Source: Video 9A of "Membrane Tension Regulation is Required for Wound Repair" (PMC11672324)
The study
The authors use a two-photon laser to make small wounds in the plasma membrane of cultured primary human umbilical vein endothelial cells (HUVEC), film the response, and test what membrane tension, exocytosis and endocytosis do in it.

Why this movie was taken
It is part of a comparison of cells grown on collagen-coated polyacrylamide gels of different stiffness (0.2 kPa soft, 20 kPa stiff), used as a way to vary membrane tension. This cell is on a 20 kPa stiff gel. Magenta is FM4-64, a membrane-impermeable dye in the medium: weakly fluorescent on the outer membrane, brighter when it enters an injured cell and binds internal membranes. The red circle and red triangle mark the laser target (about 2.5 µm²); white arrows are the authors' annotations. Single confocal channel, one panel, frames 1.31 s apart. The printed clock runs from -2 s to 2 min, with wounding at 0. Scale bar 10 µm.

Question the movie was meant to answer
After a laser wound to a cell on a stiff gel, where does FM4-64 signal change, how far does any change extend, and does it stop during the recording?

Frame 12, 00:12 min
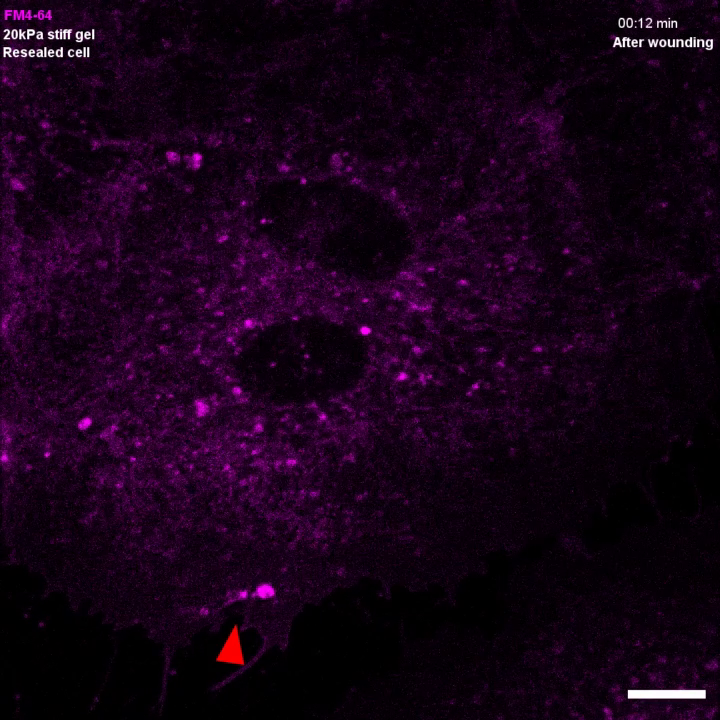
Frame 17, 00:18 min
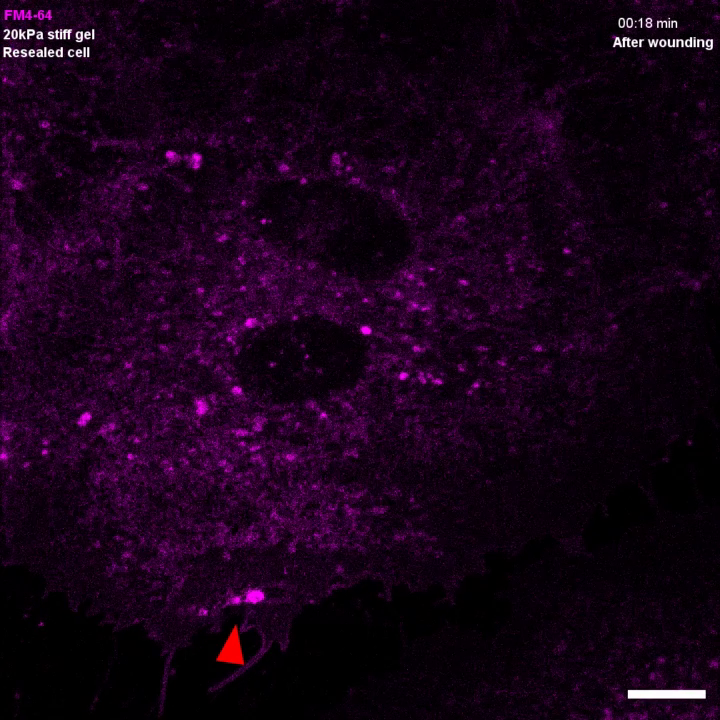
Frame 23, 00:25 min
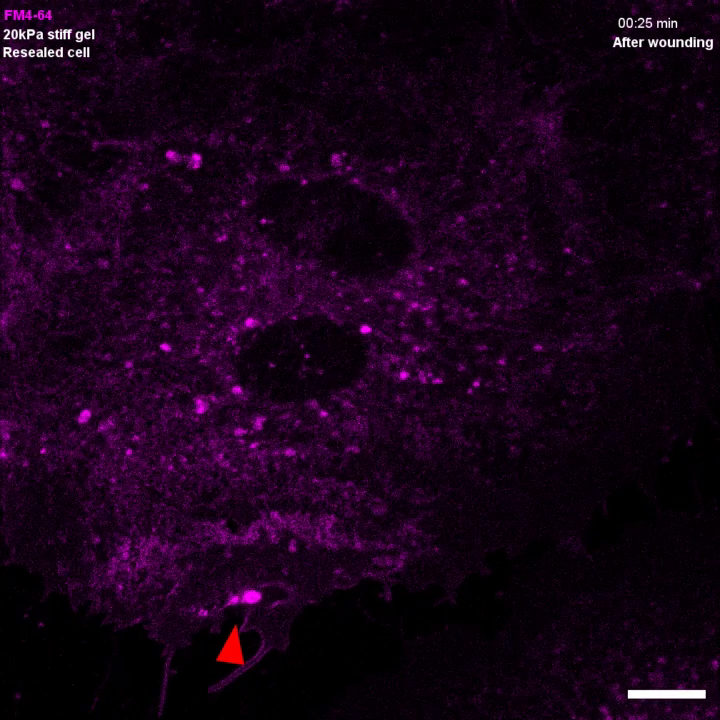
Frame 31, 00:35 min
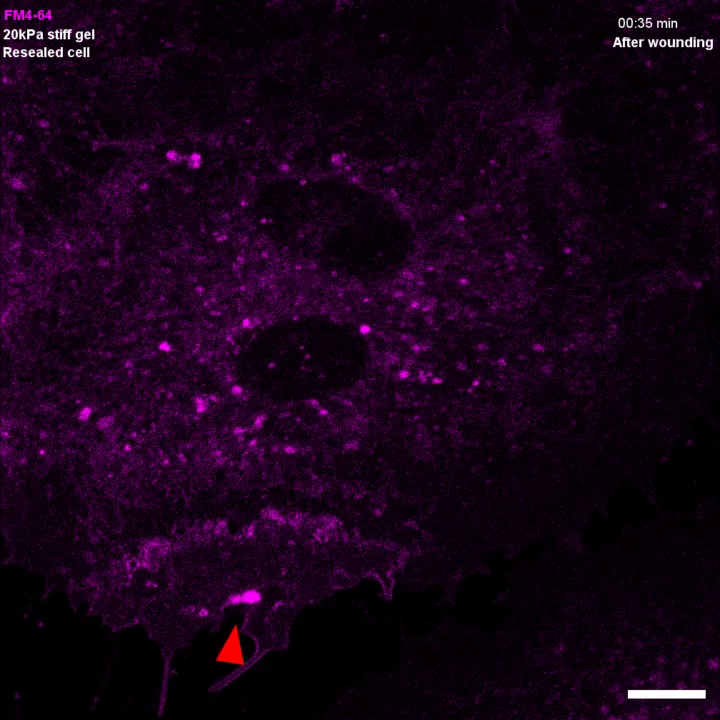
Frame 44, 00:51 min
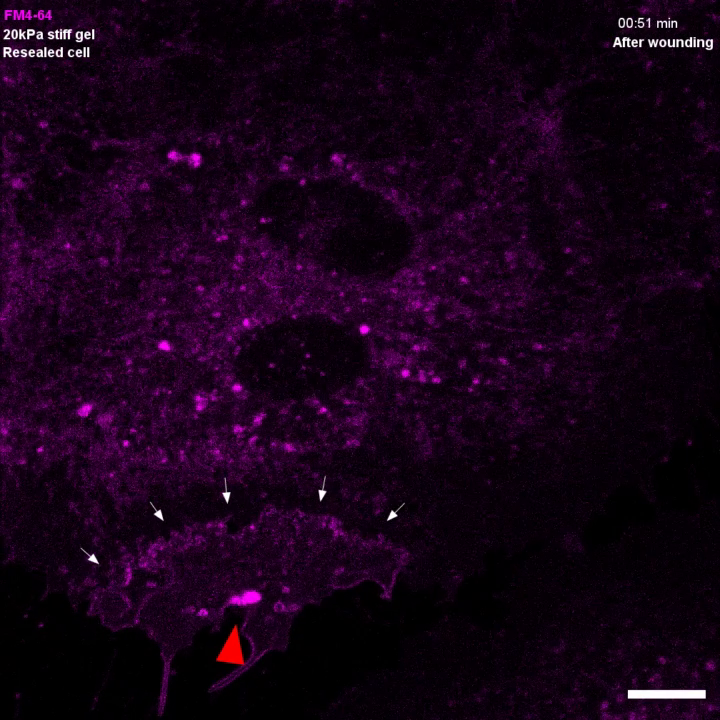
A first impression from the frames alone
A membrane boundary forms at a distance from the wound, and its position is set before dye entry stops. Seen: a smooth strip and a ragged FM4-64 band behind it separate by about 18 s (frame 17). The band's inner border is fixed by about 24 s, when total signal plateaus, and the band then thins into a line without moving. Stained membrane also stays at the breach, but the lasting outline is far from it. Inference: the cell may stop entry by partitioning off a strip of lamella rather than patching the hole. The order (position, then plateau, then refinement) fits a barrier that works before it looks continuous. It also fits a hole sealed elsewhere, with debris collecting at an existing boundary.

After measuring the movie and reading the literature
Wounded cell edge may be walled off
In one filmed blood-vessel cell on a stiff gel, a lasting membrane line formed about 10-15 µm inside a laser wound, with the strip outside staying stained and the zone just inside clearing; whether this line is what stopped the leak was not tested.

Untested first: no late dye, photobleaching, cytosolic marker or z-stack exists for this cell, so its line cannot be shown to be a barrier. The order test that could be run did not support the reader: the inner border appears at a median 20 s (range 9-31 s), and the dye breakpoint is 21.5 s with a 95% range of 13.5-44 s and strong regional dependence.

What is seen, in one cell, is this. Dye spreads through the wounded lamella, and by about 16-20 s a smooth outer strip and a ragged inner band are separate. The band brightens to about frame 26 and resolves into a thin scalloped line 10-15 µm from the wound clump. Five of eight column groups are near their final place by 16-21 s, but both ends still move. Outside the line the lamella stays at about twice its pre-wound staining; just inside, signal rises and then falls below its start. The step is about 1 µm wide and does not broaden over 77 s. The clear zone is narrow, and the organelle-rich body beyond stays brighter than the strip. The margin is still while cytoplasm near the line moves inward, so this is retraction, not drift.

Video S1 partly supplies the missing test, in another cell. Mostly cytosolic GFP-amphiphysin falls toward background in the wounded strip behind a sharp front and does not refill (1 of 1 testable cell). Against a simple wall, the front keeps creeping inward, is sharp before any FM4-64 step, and the strip's FM4-64 later falls to the body's level. A set-back FM4-64 boundary is clear in one of four other FM4-64 movies (S2), partial in S1, and absent in the soft-gel and non-resealed cells.

I judge separation of the strip in this cell about 60% likely, and that the boundary rather than closure at the hole stopped dye entry about 30%. Retraction leaving a membrane footprint explains much of the same evidence.

The authors point arrows at the arc, call it the wound delineation site and plot its area, reading it as delayed repair. I read the Fig. S9 legend but could not view its image. Plugs, and an older partition model inward of a cut end, are known from axons; convoluted membranes at HUVEC wounds were reported by the same group. This is a new case of a known kind, with the build-up and cytosol loss as the added parts.

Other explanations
1. The hole itself sealed and the line is vesicles or debris at an existing boundary, with dye kept in the strip (about 25%). For: a clump persists at the breach; frame 1 has a slight difference across the future line; in S1 strip FM4-64 later falls. Against: no blurring for 77 s and GFP does not return in S1.
2. Mechanical retraction of cytoplasm leaving a membrane footprint, the line being the new cell edge (about 40%; overlaps with the lead and is not separable here). For: graded inward shift, creeping S1 front, footprints reported after soft-gel retraction (Fig. S9A legend). Against as a full account: the band thickens and then refines into a convoluted line.
3. Focus or thickness change (about 8%). For: no z-data. Against: margin, far field and neighbour stable.
4. Compression, annotation or display scaling (about 2%). Against: arc, gap and strip exist at frames 14-30, before arrows.
The probabilities overlap and are judgements.

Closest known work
Nearest: PMC11672324 (source, opened): same arc, its area quantified; no partition or timing claim found in the passages read. PMC10161044 (same group, opened by keyword): HUVEC wounds reseal within 30 s, CLEM shows convoluted vesicular membranes around wound edges, and it argues against a large intracellular patch; no set-back boundary in the passages read. PMC10050709 (review, opened): vesicle plug or patch barriers, and an older model of a partition-like membrane proximal to the cut end of cockroach giant axons; same idea of a barrier inward of damage, but in cut axons. Left as new: the build-up of a set-back line in a wounded endothelial lamella in one cell, and GFP loss from a comparable strip in another. Not opened, search hits only: PMC7409186, PMC8877144, PMC6802926, PMC13374510. Annexin isolation of damaged blebs is recalled from memory; not retrieved.

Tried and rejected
Rejected: 'position, then plateau' order; timings overlap and depend on region. Rejected: one arc fixed from the start; both ends move. Rejected: drift or bleaching as the cause. Dyn2-GFP in the S2 patch rises with FM4-64 (21.6 to 45.2), so bleed-through or recruitment prevents an exclusion test; the ring dips from 52 to 33 and recovers to 58. Wide-window green-front detection in S1 was unreliable and replaced by a restricted window. S3 was viewed but not measured. First script failed on a missing module. Searches in checks gave no closer match by title and abstract, apart from the papers listed.

